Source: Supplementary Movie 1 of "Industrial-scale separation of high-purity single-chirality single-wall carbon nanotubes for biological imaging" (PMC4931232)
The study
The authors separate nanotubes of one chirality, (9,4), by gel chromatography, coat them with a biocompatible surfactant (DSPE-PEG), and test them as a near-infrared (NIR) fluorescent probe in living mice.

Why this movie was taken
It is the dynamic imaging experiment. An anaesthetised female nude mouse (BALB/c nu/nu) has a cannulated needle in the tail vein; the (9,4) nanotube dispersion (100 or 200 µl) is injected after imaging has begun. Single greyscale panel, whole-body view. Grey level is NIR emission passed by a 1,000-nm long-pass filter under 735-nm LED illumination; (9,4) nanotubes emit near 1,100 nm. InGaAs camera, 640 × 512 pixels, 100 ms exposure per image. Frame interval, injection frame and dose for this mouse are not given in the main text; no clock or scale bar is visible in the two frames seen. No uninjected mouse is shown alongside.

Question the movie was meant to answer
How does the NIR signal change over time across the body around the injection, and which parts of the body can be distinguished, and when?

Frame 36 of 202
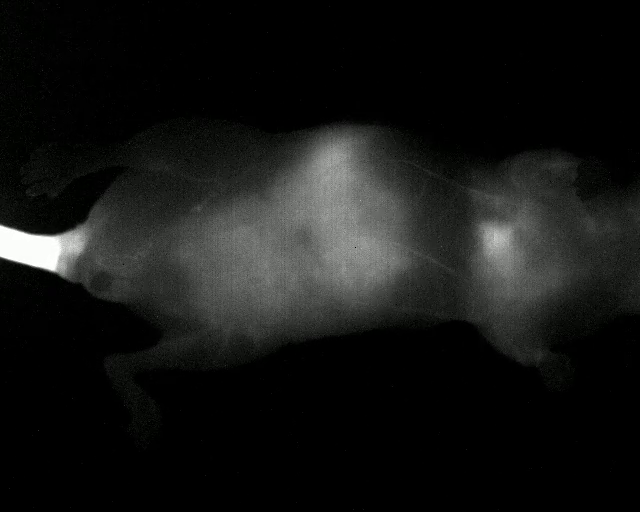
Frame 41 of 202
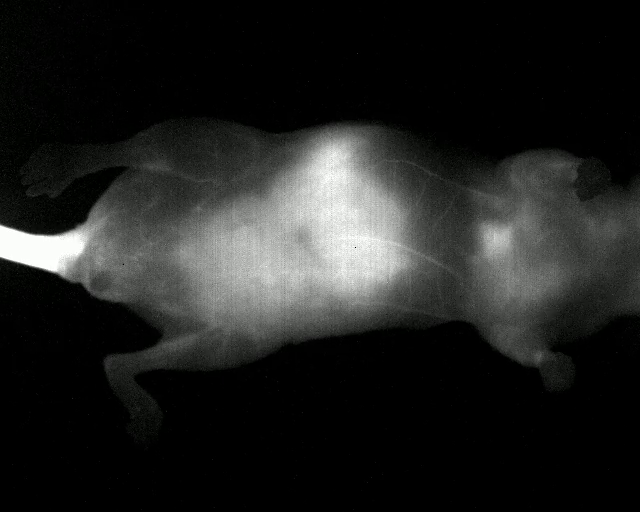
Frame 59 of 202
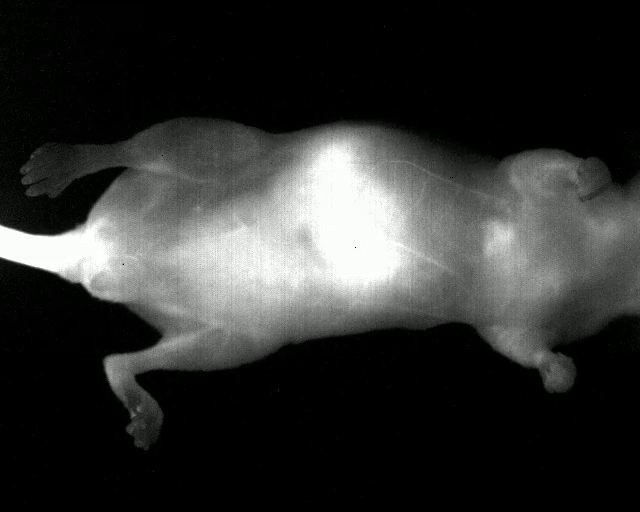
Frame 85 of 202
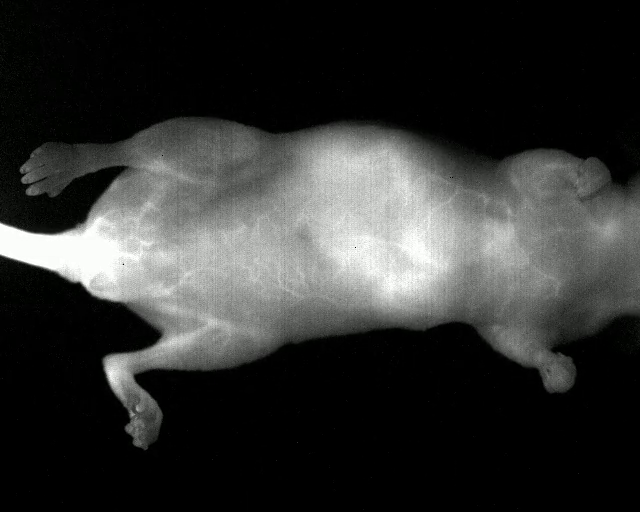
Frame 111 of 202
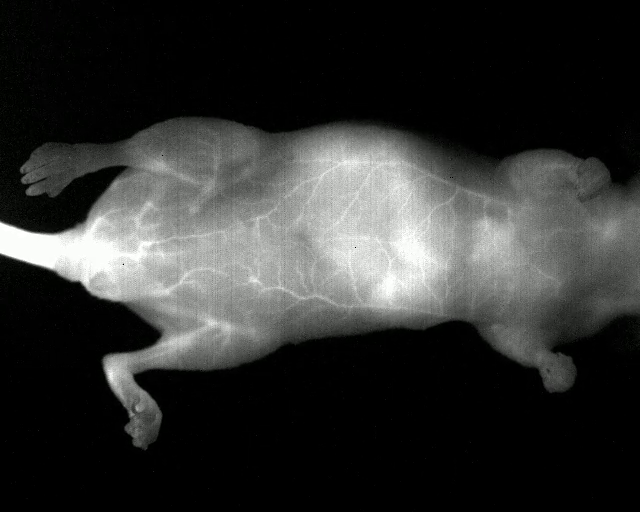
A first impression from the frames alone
Peak signal moves headward from the front abdomen into two foci behind the chest, as a portal second pass would. The frames show the saturated front abdomen (64-69) shrink from its rear and one flank, survive only at its forward side (75), then give way to two foci nearer the chest (81-98), which later fade partly. The zone that gains was the darkest part of the trunk during the arterial phase. Liver receives most of its blood from gut and spleen through the portal vein, so a hand-over from gut bed to liver is a plausible inference. The movement is more specific than the late fill alone. Alternatives are superficial vessels crossing both foci, scattered light, or late body-wall filling. The diffuse glow moves with breathing, which suggests part of it is deep.

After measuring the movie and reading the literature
Liver band brightens after the belly fades
In one mouse given dye through the tail vein, the belly glowed first and about 30 frames later a crescent just behind the chest, most likely the liver, brightened and partly faded, as expected if most of its blood comes by way of the gut, though the route itself was not tested.

The test that would prove the proposed cause, blocking the portal vein or measuring its signal, cannot be run on this movie. What can be settled is the hand-over itself.

When nanotubes enter the tail vein the chest lights first, then the abdomen, while a zone just behind the chest stays dark. Later that zone brightens as the abdomen fades. This is real in the one mouse filmed. Of boxes that never clip, 61 of 64 in the zone peak at frames 84-106, and 96 of 107 in the abdomen peak at 58-70. The lag is about 30 frames. Between frames 60-66 and 88-97 the zone gains 29% and the abdomen loses 26%.

The word 'moves' needs correcting. Time-to-peak jumps over 20-40 pixels instead of sliding. Two regions exchange brightness, and the two foci are the brightest parts of one crescent spanning the trunk. The shrinking plateau at frames 64-75 is partly display clipping.

The crescent also fades. Late peak and loss above 5% occur together in 53 of 64 zone boxes and in 0 of 107 abdomen boxes. Neither feature alone is unique: 51 of 199 hind boxes peak late, and 36 of 176 front boxes fade, mostly from earlier peaks. Skin veins as a whole keep their contrast after about frame 109 while non-vessel zone pixels fall, so vessels are a poor source for the late peak. Scatter probably supplies some of the early signal.

Position, dimming with breaths (45 of 64 boxes, against 3 of 107 in the abdomen) and the authors' label beside it make this liver at about 90%. Portal delivery is the natural reason for its lateness, since liver blood arrives by artery and portal vein. But the kinetics do not choose. A delayed abdominal curve beats a delayed shoulder curve in only 17 of 32 boxes, and a double bolus through the heart gives nearly all tissues a second rise. I put the portal route at about 70%, on physiology more than on this movie.

The source paper says liver appears after heart and lungs and prints panels at 2 and 20 s. The passages, figure and supplement examined do not give the abdominal phase, lag or wash-out. If the last frame is the 20 s panel, the lag is about 3 s.

The physiology is textbook, and two likely precedents could not be opened. This is a measurable example of a known process, and a caution that the early bright abdomen is probably not liver.

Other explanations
1. Late liver filling without a gut stage (slow hepatic arterial delivery or recirculation of the double bolus): about 20%. Fits as well as the abdominal input (17 of 32 against 15 of 32 boxes). Against: established physiology, and the band peaks about 25 frames after shoulder, which favours an extra bed without naming it.
2. Late body-wall or muscle fill: about 6%. For: 51 of 199 hind boxes also peak late. Against: only 6 of 199 peak late and wash out; thigh keeps rising.
3. Superficial vessels: under 5% for the band. For: vessels cross both foci and late focus 1 looks streaky. Against: overall vein contrast rises 20.5 (frame 91), 26.2 (109), 26.9 (199) with no wash-out; non-vessel band pixels peak at 88-94 (173) and fall to about 156. Vein contrast inside the band is noisier (13.9-24.5).
4. Scattered abdominal light: under 3% for the late peak, but likely much of the early band signal. Undelayed abdominal curve leaves 35-44 grey rms.
5. Saturation or display scaling: under 2% for the hand-over, which is seen in never-clipped boxes. It does distort the apparent shrinking of the plateau.
6. Stomach or spleen as the side focus alone: about 15%. It lies at the lower edge, the animal's left if the view is not mirrored; its late peak (102) does not suit a purely arterial organ.

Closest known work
Nearest opened: PMC4931232 (the source). Same mouse and movie; states liver appears after heart and lungs. Left as new: abdomen-before-liver order, the lag of about 30 frames, and the late peak with wash-out.
PMC6695151 (opened): human liver contrast MRI modelled with separate arrival times for hepatic artery and portal vein. Same principle, with a measured portal input; differs in species and method. Left as new: only that a through-skin nanotube movie shows something compatible with it.
PMC5909364 (opened): indocyanine green in mice by photoacoustics; organs including liver peak within about 30 s and decay; no organ order in the passages read.
PMC5454457 (opened): fast NIR-II video of mouse vessels; no liver hand-over in the passages read.
PMC13067109 (opened): SWIR mouse imaging with liver saturation, 1 h after injection.
PMC11568778 (opened): label-free mouse anatomy, used for no kinetic claim.
PMC5390945 (title and opening only): human liver MRI arrival delays.
PMC3107273 and PMC2575375 (not in the open collection): recalled as dynamic-contrast organ imaging in mice with nanotubes and dye. They may already show this sequence; untested.

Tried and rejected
Choosing the route by kinetics: abdomen against shoulder input, 17 of 32 band boxes, a tie. Single delayed-and-smeared abdominal curve: 6-10 grey rms; adding an undelayed part gives 3.6-4.5, but the same model fits thigh (3.5) and pelvis (3.9), so fit quality is no evidence for a portal route. Wash-out alone as a liver marker: rejected, 36 of 176 front and 25 of 199 hind boxes also exceed 5%. My earlier near-junction two-curve fit used band pixels as their own reference; replaced by the held-out test. Whole-body matrix factorisation: unstable, not used. Limb ROIs that fell on background discarded. A travelling front: rejected in favour of a step. Ten searches used; an eleventh refused.

